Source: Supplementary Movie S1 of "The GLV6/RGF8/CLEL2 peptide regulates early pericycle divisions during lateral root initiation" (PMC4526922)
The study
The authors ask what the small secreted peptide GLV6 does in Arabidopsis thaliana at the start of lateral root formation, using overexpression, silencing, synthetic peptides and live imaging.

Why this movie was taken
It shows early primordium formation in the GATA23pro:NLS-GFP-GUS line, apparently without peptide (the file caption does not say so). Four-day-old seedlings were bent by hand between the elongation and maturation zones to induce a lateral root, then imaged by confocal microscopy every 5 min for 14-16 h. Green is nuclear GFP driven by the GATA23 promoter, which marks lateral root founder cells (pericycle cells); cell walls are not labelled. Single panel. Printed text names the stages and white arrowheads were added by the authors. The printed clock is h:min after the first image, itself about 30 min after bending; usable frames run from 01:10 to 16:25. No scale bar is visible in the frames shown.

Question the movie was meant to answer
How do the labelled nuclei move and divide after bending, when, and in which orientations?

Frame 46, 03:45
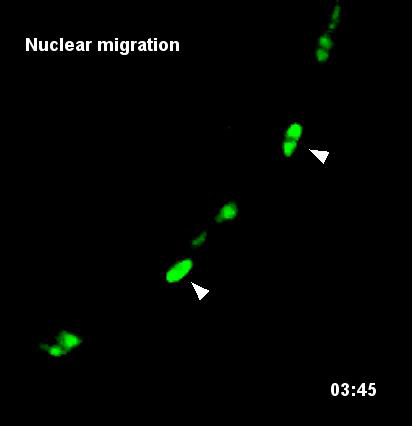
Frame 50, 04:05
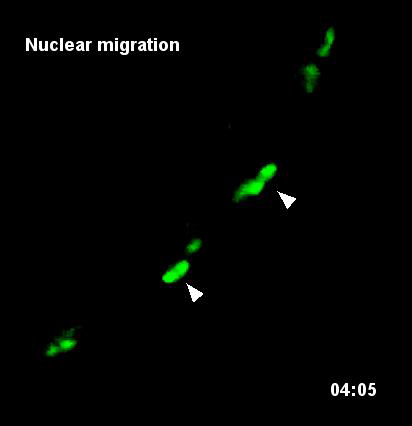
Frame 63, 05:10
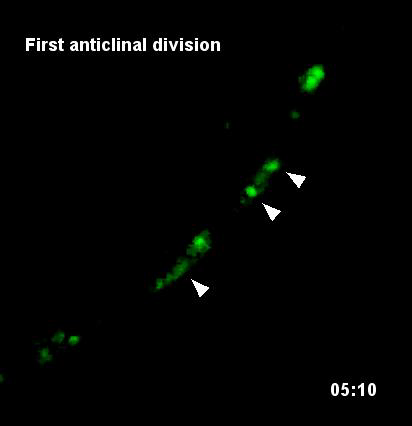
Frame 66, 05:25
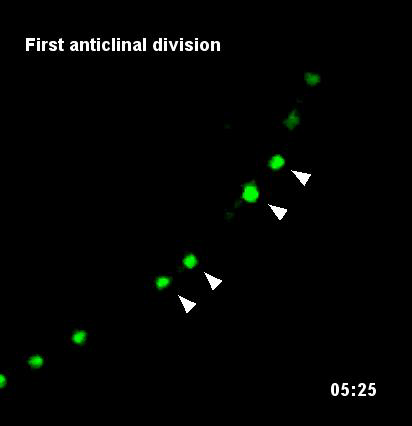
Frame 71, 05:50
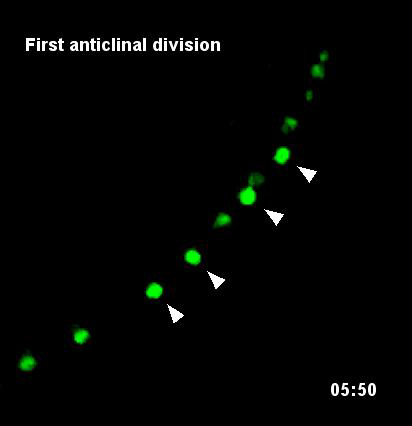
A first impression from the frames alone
A nucleus apparently in a neighbouring file comes into axial register with the founder and divides in near step. Seen: between 03:45 and 04:05 the unarrowed middle nucleus moves opposite to the upper arrowed nucleus until they overlap, stays there, and disappears by 05:00, within about 10 min of the founder. Dim nuclei then emerge on both sides of the upper inner daughter, one of them between the two bright sisters. Inference: nuclei in one end-to-end file should not interleave like this, so a second file probably converged on the same axial position and divided nearly together. That would mean nuclear position and mitotic entry are coordinated across files as well as between end-to-end partners. An alternative is that the middle nucleus is the upper nucleus's real meeting partner.

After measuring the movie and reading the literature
Neighbouring row of root founder cells divides too
While a new side root starts, a fainter nucleus, probably in the next row of cells, shifts to lie beside one of the two marked founder nuclei and divides about ten minutes after it, but seven nuclei along this stretch divide within about 40 minutes, so the closeness in time is not special to these two.

Two limits first. The files carry no wall marker and no depth, so the assignment of nuclei to files cannot be tested directly. And the one test of special timing between files came out against the first reader's inference.

Lateral roots start when two end-to-end pericycle cells bring their nuclei towards a shared wall and divide. The first reader noticed a third, unarrowed nucleus that meets the upper founder nucleus and divides at nearly the same time.

That observation holds for the one site available. The middle nucleus stays at 238-246 px until frame 47 and shifts to 219 by frame 49, while the upper founder runs from 102 to 188. Nearby nuclei stay put. The founder disperses at frame 59, the middle one at frame 61, ten minutes later. Bright sisters appear at frame 63; two dim nuclei follow at frames 66-69, centred on the middle nucleus's last position, one of them between the bright sisters. They remain about one nuclear length apart at division, so register is partial.

A second file is the best reading. Five of five dim nuclei, two before division and three after, lie to the same side of the bright row (about -4 to -6.5 px, against -1 to +4). The offset exists before the nuclei meet. In Movie 2 one of two panels, with the control peptide, repeats the interleaving, and there a dim nucleus crosses the level where the founder's flooded cell ends. Its sideways offset is weak, and the other panel does not show interleaved sisters.

Coordination across files beyond the general wave is not supported. Seven nuclei enter mitosis within eight frames; 9 of 21 pairs are within ten minutes, and the two assignable cross-file lags average 3.5 frames against 3.4 for all pairs. In Movie 2 the straddling nucleus is about 40 minutes behind one founder and five from the other. The bend as common trigger is enough, though untested.

The paper's Introduction already places founder pairs in two or three files, and Table 1 gives a 24 min mean lag within a pair. Fig. 6D-E shows the extra nuclei unlabelled. No published cross-file lag was found, but the searches were shallow.

One detail may deserve 3D imaging: the middle nucleus moves away from the dim nucleus that may be its own partner (39 to 73 px) before dividing. One site and faint signal make this weak.

Overall: real, expected, and of low novelty.

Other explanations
(a) Middle nucleus is the upper nucleus's real end-to-end partner, one file only: about 6%. For: they approach and touch. Against: interleaved daughters (168, 203, 219, 255) and a sideways offset already present before they met (-5.6 against +2.8 px). (b) Dim nuclei existed before and only came into focus: about 5%. For: single view, clipped display. Against: they appear 5-6 frames after the middle vanishes, centred on it, while neighbours stay in focus. (c) The dim pair comes partly from the lower dim companion (s about 288, lost at frame 66): about 6% as the full account. For: a faint nucleus near 320 from frame 78 and a second one near 255 (two peaks, 249 and 264, resolved in frame 90 only) would be centred on 288. Against as the source of the 252 spot: it is present in frames 66-68, too soon. Both parents may have contributed a nucleus near 255. (d) Nuclei swapped identity while overlapping in frames 50-57: possible, both saturate; it would exchange the order of division but not the second-file reading. (e) The middle nucleus brightens in frames 58-60: probably the neighbour's flooded GFP added on top.

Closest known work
Nearest is the source itself, PMC4526922 (opened): founder pairs in two or three contiguous files, and division a few minutes apart within a pair. What is left as new is only one cross-file example: meeting, partial register and a 10 min lag. PMC8227676 (review, opened at matching passages): simultaneous migration of nuclei in neighbouring founder cells to the common wall; end-to-end partners, not side-by-side files. PMC3817398 (opened at matching passages): pairs of xylem-pole pericycle founder cells, three files of xylem-pole pericycle; no nuclear timing. PMC3572949 (opened at matching passages): orientation of first divisions; nothing seen on cross-file timing. From memory only and not found in the searches: light-sheet work by von Wangenheim and colleagues (2016) on founder cells in several files; a lead, not a test.

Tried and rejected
Stage drift: rejected, as neighbours stay put. Near-synchrony as a cross-file effect: not supported. Transfer of signal between files from the brightening of dim nuclei when a bright neighbour enters mitosis (middle 285 to 609 in frames 57-60; companion 53 to 260 in frames 60-61): not pursued, added flooded GFP may explain it. Cell outlines by flooding in the main movie: unusable, black-clipped. Against my reading: in Movie 2 rGLV6p the sideways offset is weak (dim x 174-178 against 176-182 for bright nuclei); the GLV6p Hyp panel does not show interleaved sisters; the lag there is 40 min to one founder. Eight literature searches found no paper on mitotic lag between files (counting seven listed outputs plus none further); titles and abstracts only.

